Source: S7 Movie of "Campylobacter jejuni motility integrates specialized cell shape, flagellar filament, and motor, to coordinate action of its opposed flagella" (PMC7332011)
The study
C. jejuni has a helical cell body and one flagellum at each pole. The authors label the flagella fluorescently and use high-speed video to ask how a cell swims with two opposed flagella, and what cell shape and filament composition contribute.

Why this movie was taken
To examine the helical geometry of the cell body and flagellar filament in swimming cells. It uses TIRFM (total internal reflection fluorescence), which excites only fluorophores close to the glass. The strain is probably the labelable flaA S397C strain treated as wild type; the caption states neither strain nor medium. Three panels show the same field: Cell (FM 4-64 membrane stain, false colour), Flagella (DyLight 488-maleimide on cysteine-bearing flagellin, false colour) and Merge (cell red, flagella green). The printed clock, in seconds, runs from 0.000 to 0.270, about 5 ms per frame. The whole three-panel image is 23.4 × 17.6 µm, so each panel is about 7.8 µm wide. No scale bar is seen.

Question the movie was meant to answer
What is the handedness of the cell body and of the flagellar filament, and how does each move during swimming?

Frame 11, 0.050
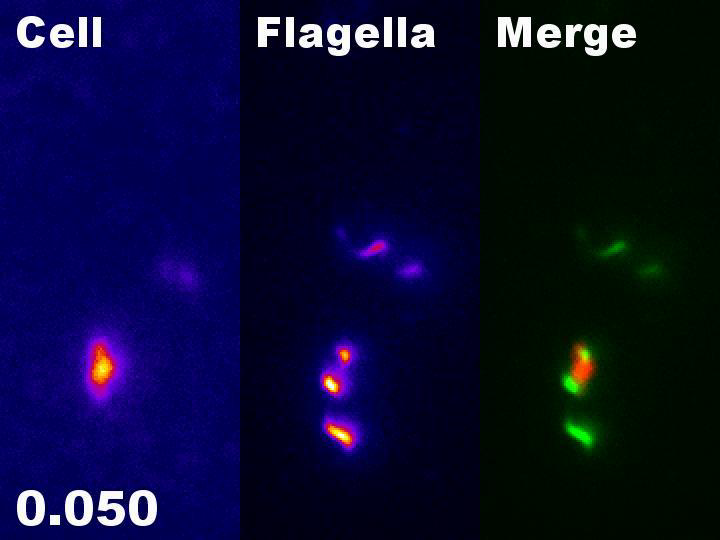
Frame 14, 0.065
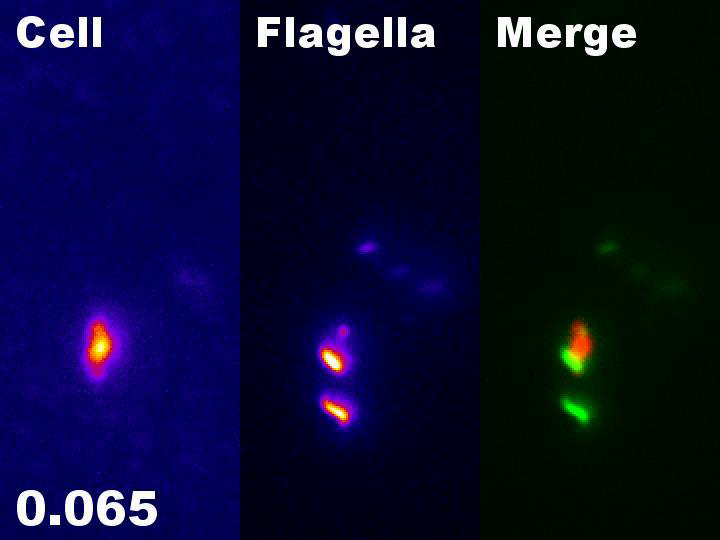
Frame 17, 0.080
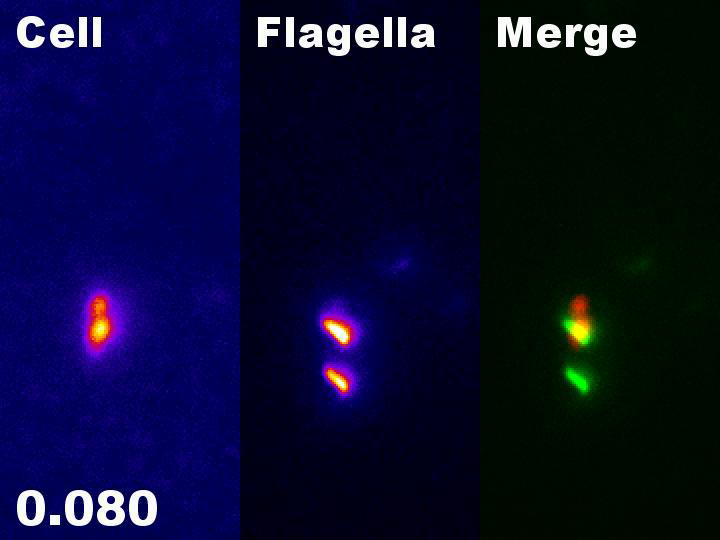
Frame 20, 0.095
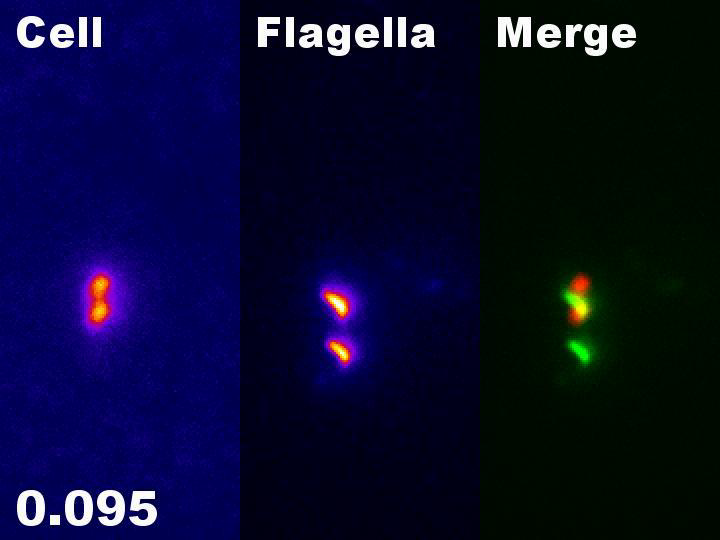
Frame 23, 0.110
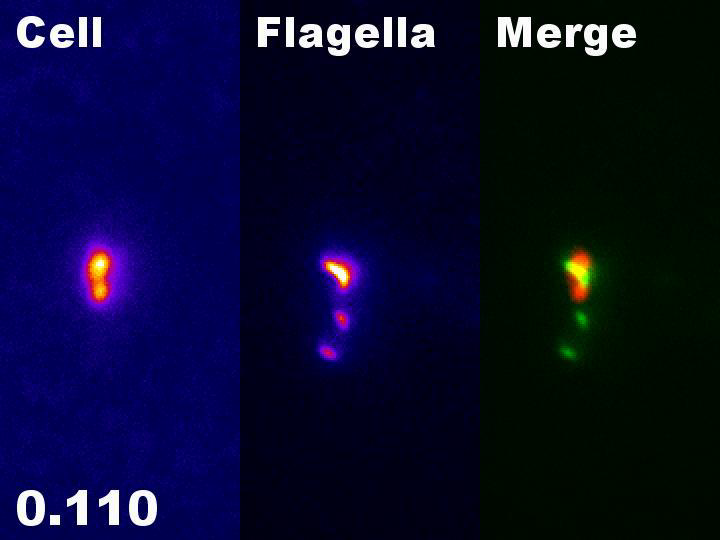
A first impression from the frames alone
Membrane contacts lean opposite to the filament stripes, suggesting body and filament have opposite handedness. Frames: elongated filament stripes keep one tilt in both cells. The brighter body lobes often lean slightly the other way (clearest around frames 28, 42 and 46), though some stand upright. Inference: left-handed filament and right-handed body, if the view is from the glass and unmirrored. Opposite handedness would let a counter-rotating body send its wave rearward and add thrust, and could affect how easily a filament wraps and unwraps. The lean is small and the lobes are close to the optical blur.

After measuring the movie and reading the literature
Body and flagella coil in opposite directions
In the one cell that could be measured in this movie, patches of the corkscrew-shaped body lean slightly one way while the flagella lean steeply the other way, as expected if they coil in opposite directions, which the source paper already reports and plots.

Campylobacter jejuni is a short corkscrew with a flagellum at each end. Under TIRF only strands nearest the glass shine, so a helix appears as a row of slanted patches whose slant gives its handedness. The first reader saw filament stripes slanting one way and body patches leaning slightly the other.

First, what is missing. The body lean could be measured in 1 of 1 suitable cell here. In S6, the only other TIRF movie opened, it was unclear in 2 of 2 cells (+4°, 58% positive; and swings of about ±25° around image vertical), although the filament tilt repeated in both (-46° and -49°). No straight-cell TIRF movie, raw data or parity calibration was available.

Within this cell the observation holds. In frames 10-49 body patches lean on average +11.4° from vertical (95% CI 8.8-13.9, 63 patches, 40 frames), and filament spots -47.2° (92 spots). The most elongated body patches lean less, +7.6°, and some stand upright or reverse. Aligned averages give +13 to +14° against about -49°, also in the later, less clipped frames. The path and mean body axis are within 0.3° of vertical. Filament light barely enters the membrane channel (red 3.6 against green 179). The estimator gives zero for a synthetic straight body and opposite signs for mirror helices.

Opposite handedness is therefore the best reading for this cell. Motion gives secondary support: body and filament patterns both fit rearward waves. A body and filament that counter-rotate can do this only if their hands are opposite. Counter-rotation is assumed, and sampling at 200 frames per second leaves aliasing open. Calling the body right-handed and the filament left-handed also requires an unmirrored image. Thrust and unwrapping are not tested by this movie.

The paper supplies the replication. Its abstract, a Results section, Fig 3 and this movie's caption state a right-handed body and left-handed filament; Fig 3C plots -39±6° and +44±5°, N=20 each. It also makes the thrust argument, and reports that filaments often fail to unwrap in straight cells. Nothing in the finding is left as new.

My mean lean is about a third of the published angle. That does not contradict the paper: a blurred 39° helix can yield 11-41° and a 25° helix 6-22°. An apparent faster body rate (about 75 against 49-50 Hz) rests on one cell, may be aliased, and comes with inconsistent spacing estimates: 20-27 pixels between lobes against 33.5 from the wave fit. Interest is low because the finding is the movie's published purpose.

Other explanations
(1) Blur, noise or one-cell peculiarity, about 12% from this movie alone (5% with Fig 3C): bootstrap and aligned averages are against it, but S6 does not repeat it. (2) Tilted axis, about 2%: axis within 0.3° of vertical. (3) Filament leakage into the membrane channel, below 1%: red about 2% of green, and leakage would pull the lean the other way. (4) Real helices in a mirrored image, about 5-10%: swaps both labels but keeps them opposite, provided the two dual-view channels share parity; the upper cell drifts right in both. (5) Bent or wobbling body rather than a helix, about 3-5%: multiple lobes with a rearward wave argue against it, but weakly. (6) Aliased wave direction: not excluded; it would remove the secondary support only. (7) Thrust and unwrapping roles: not tested by this movie; the paper has straight-mutant evidence for unwrapping and speculates on contact area.

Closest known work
PMC7332011 (source, opened): same movie, same claim, same thrust and unwrapping reasoning, with histogram. Nothing is left as new; only the size differs (39° published against about 11-14° mean here, from a clipped, compressed movie). PMC10058440 (Helicobacter motility review, opened): helical body gives about 7-20% speed advantage in H. pylori and cites the source for C. jejuni unwrapping; no body-filament handedness measurement in passages read. PMC10790790 (C. jejuni VidA/VidB, opened): wrapping and body rotation in viscous media; no handedness in passages returned. PMC3310789 (Pgp1 and helical shape) and PMC5711944 (P. putida coiling): not opened, abstracts only.

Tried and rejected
Straight-cell control in S10: no lobes resolved by eye; S3 likewise. S6 body lobes: no clear lean; the cell axis there was fitted from the same body image, so the test is weak both ways. First motion-blur model had the body wave going forward; discarded and rerun with a rearward wave. First script failed on an import. Converting the measured lean to a true body angle was rejected because blur and depth make it ambiguous. My first draft's remark that body lobes stay almost fixed to the glass was dropped as a claim, because the wave fit disagrees.

